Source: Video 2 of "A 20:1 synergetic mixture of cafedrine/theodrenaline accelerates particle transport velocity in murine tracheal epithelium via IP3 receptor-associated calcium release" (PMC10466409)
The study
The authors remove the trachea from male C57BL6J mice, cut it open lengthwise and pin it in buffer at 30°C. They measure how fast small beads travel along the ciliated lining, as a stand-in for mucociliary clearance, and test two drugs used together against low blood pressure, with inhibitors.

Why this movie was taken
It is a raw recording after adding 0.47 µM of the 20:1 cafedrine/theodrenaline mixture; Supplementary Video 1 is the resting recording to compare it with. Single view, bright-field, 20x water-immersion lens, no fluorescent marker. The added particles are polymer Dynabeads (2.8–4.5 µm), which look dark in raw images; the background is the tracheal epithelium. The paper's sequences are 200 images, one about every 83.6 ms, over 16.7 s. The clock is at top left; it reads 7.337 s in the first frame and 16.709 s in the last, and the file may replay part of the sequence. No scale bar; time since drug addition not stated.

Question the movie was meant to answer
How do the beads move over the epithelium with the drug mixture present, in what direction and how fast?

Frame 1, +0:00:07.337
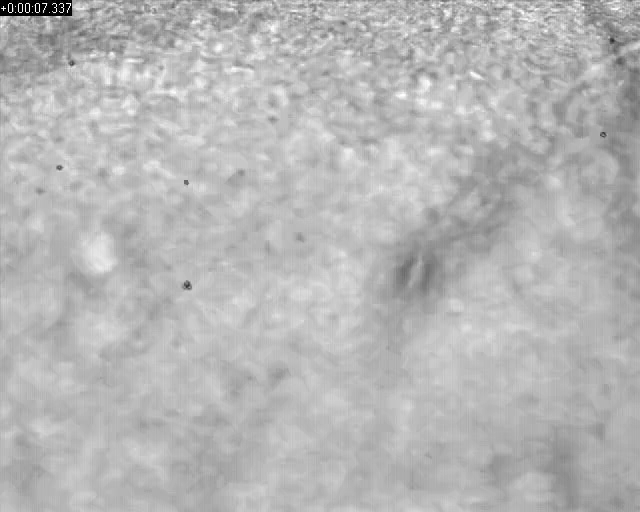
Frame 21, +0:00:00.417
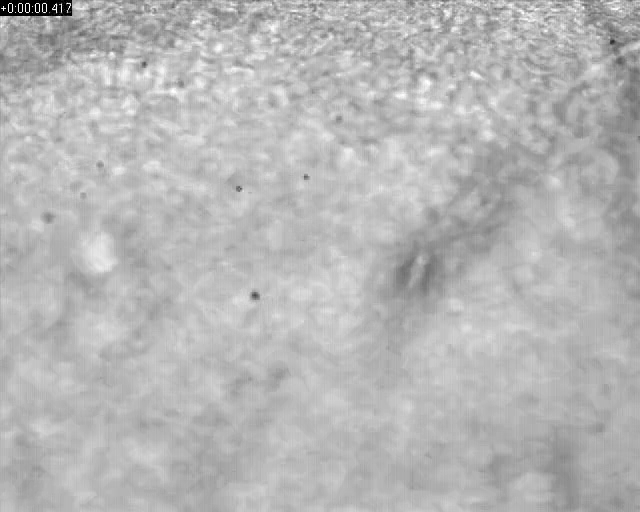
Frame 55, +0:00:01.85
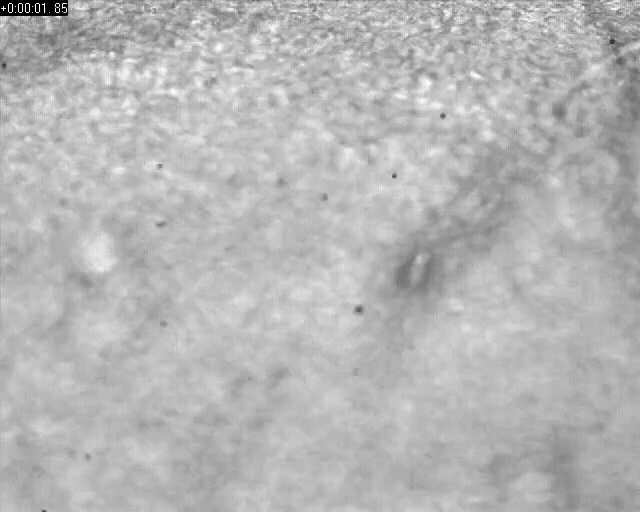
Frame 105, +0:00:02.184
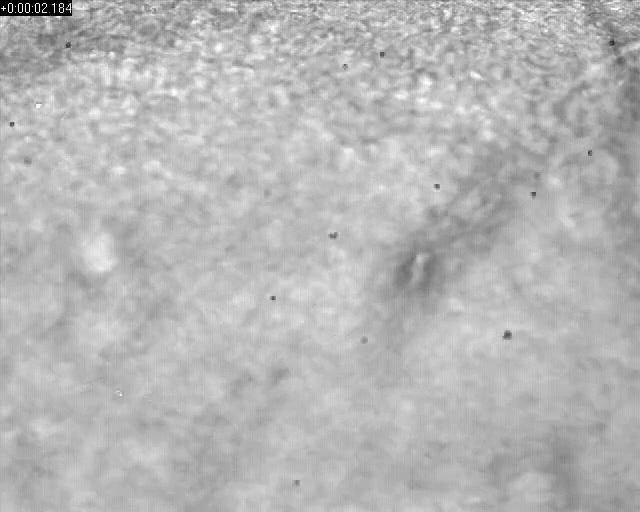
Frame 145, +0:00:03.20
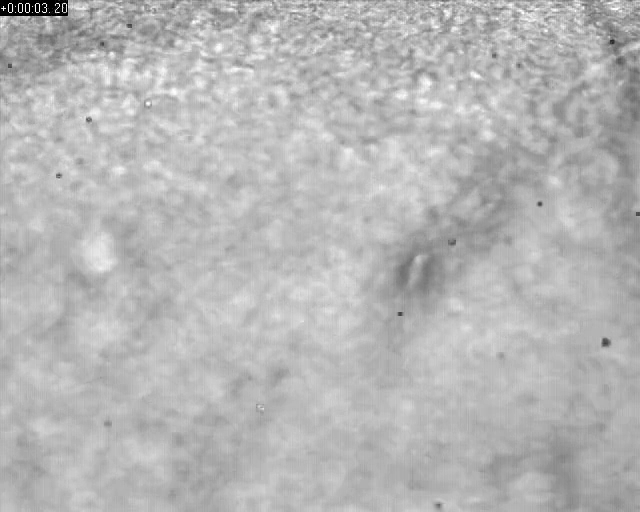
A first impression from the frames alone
Only one component of bead velocity decays, so the flow swings round as it slows. Seen in frames (rough readings from the contact sheets): the slowing is not a simple scaling. One bead far from the grained edge can be followed from frame 329 to 592. Its speed along the long axis of the field falls by about one third, while its drift across that axis, away from the grained edge, stays within about 10%. Its path therefore steepens from about 12° to about 16°. Over nearly the same mid-field cells, the compact group at the start runs about 8° to the long axis and a single bead at the end (frames 592 to 797) about 15 to 19°. The forward component roughly halves between them and the sideways component is nearly equal. Inference: if cilia with fixed alignment simply beat less, both components should shrink together. A roughly uniform extra current along one axis, dying away over a steady cilia-driven flow, would leave the other component unchanged and turn the flow. The early turn relative to rest fits this. If so, the sideways component is an internal gauge of ciliary drive, and it hardly changes in 17 s. Different bead heights, with a different flow direction at each height, are the main alternative.

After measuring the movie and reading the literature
Forward bead drift fades, sideways drift does not
In one drug recording the beads' speed along the picture's long axis fell in all 16 late tracks that could be compared at the same place, while sideways drift fell in only 4; a passing current in the dish is the likeliest but untested cause, and the sideways drift, which rose in all 9 comparable tracks of the resting recording, is not a steady measure of ciliary drive.

Beads over the opened mouse trachea are meant to report how hard the cilia push. The first reader noticed that in the drug film beads slow in one direction only. Away from the grained edge this is right. At matched places, forward speed fell in 16 of 16 late tracks and sideways drift in 4 of 16; with no track used twice, 14 of 14 and 5 of 14. Position-adjusted forward speed drops to 0.42 of its start (95% interval 0.36-0.53) by image 120, sideways speed is 1.09 (0.79-1.52). The clock is even and the frame steady. Matching focus weakens the contrast: forward speed fell proportionally more in 8 of 11 disjoint pairs.

Aligned cilia that merely beat less would shrink both components. That model loses on held-out sideways speed to a steady field plus a changing uniform vector, and simulations show the test can tell them apart.

What causes it is not tested: there is no vehicle film, no film with stopped cilia and no readable beat rate. A passing current in the dish is my choice, at about 65%. The best evidence is the resting film, where far beads sped up and slowed significantly more than edge beads, without drug. Three results count against it. In the drug film edge beads slowed too, 11 of 11, and the edge-far difference includes zero. At rest the sideways component moved as well, so the added flow is not on one axis. And in the paper, drug added after receptor block leaves speed near 100%, so addition alone does not systematically speed the beads. A change in part of the ciliated tissue therefore stays possible.

The reader's further step, that sideways drift gauges ciliary drive, fails. At rest it rose in 9 of 9 late tracks, from 1.08 to 1.79, and later values overlap between drug and rest.

All nine figures of the paper were viewed. They show one averaged speed per film, not components or change within a film. The film-average ratio here, 1.86, matches the reported 178%, but it falls from about threefold to about 1.5-fold within the films. Two example films cannot overturn replicated, inhibitor-sensitive averages. The nearest paper opened, PMC8522769, uses the same films and averaging. What remains new is a caution about reading a single 17-second film; the motion is real, its likeliest origin a recording artefact.

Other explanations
1. Uniform slowing of cilia with fixed alignment (about 4%). For: speed falls in every band of the drug movie. Against: both components must shrink together; away from the edge vy fell in 4 of 16 while vx fell in 16 of 16; held-out y error and simulation reject it.

2. Non-uniform ciliary change: tissue driving along x slows while other tissue does not (about 18%). For: edge beads slow in 11 of 11 and the edge-far difference in the drug movie includes zero; beat rate is unreadable at 12 images/s. Against: a current varying across the field predicts no better overall than a uniform one; the undrugged tissue shows far-field swings that the edge does not share.

3. Bead height or focus mix (about 8%). For: in disjoint contrast-matched pairs vx fell more than vy in only 8 of 11; contrast is an imperfect height proxy. Against: vx still fell in 11 of 11; bootstrap holds in focus cuts; contrast has no trend in time and weak residual correlation (-0.18 vx, 0.12 vy).

4. Stage drift, timing or splicing (under 1%). Against: checks.

5. Source of a current (drug mixing, bead addition, lens or dish movement, heating): not separable. The remainder is unassigned.

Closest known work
Nearest opened: PMC8522769 (keyword passages). Same group, same submerged mouse trachea, same beads, 200 images in 16.7 s, same 15% rule, different drugs; one averaged speed per film. What is left as new: splitting one such film by component and time. That is a caution about the measurement, not new biology.

Others opened by keyword only: PMC11816908, same assay and rule with inotropes. PMC3953516, same assay with TNF; beads added before each measurement, so the bath is disturbed before recording. PMC2654158, serotonin, particle speed and beat frequency measured separately. PMC5145217, no passage on bath convection or drift. PMC8008965, directionality of beads in mouse trachea under NO, as a static summary. PMC5510807, bead speed depends on height above cilia; bears on the height rival. PMC12566158, no match for drift, convection or background.

Searches gave no paper separating a decaying bath current from ciliary flow by component; the search covers titles and abstracts only. That a bulk current can add to ciliary flow is general fluid mechanics.

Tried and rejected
Ciliary beat from background flicker: no peak, aliased at 12 images/s, uninformative. Early against late along single long tracks: confounded by position. Overlapping early/late pairs (46 of 47) were not independent; replaced by per-track and disjoint counts. Scaled field: rejected on y. Position-dependent current: no overall gain. Model test near the edge and at y<=200: not separable. Sideways drift as a ciliary gauge: failed in the resting movie.

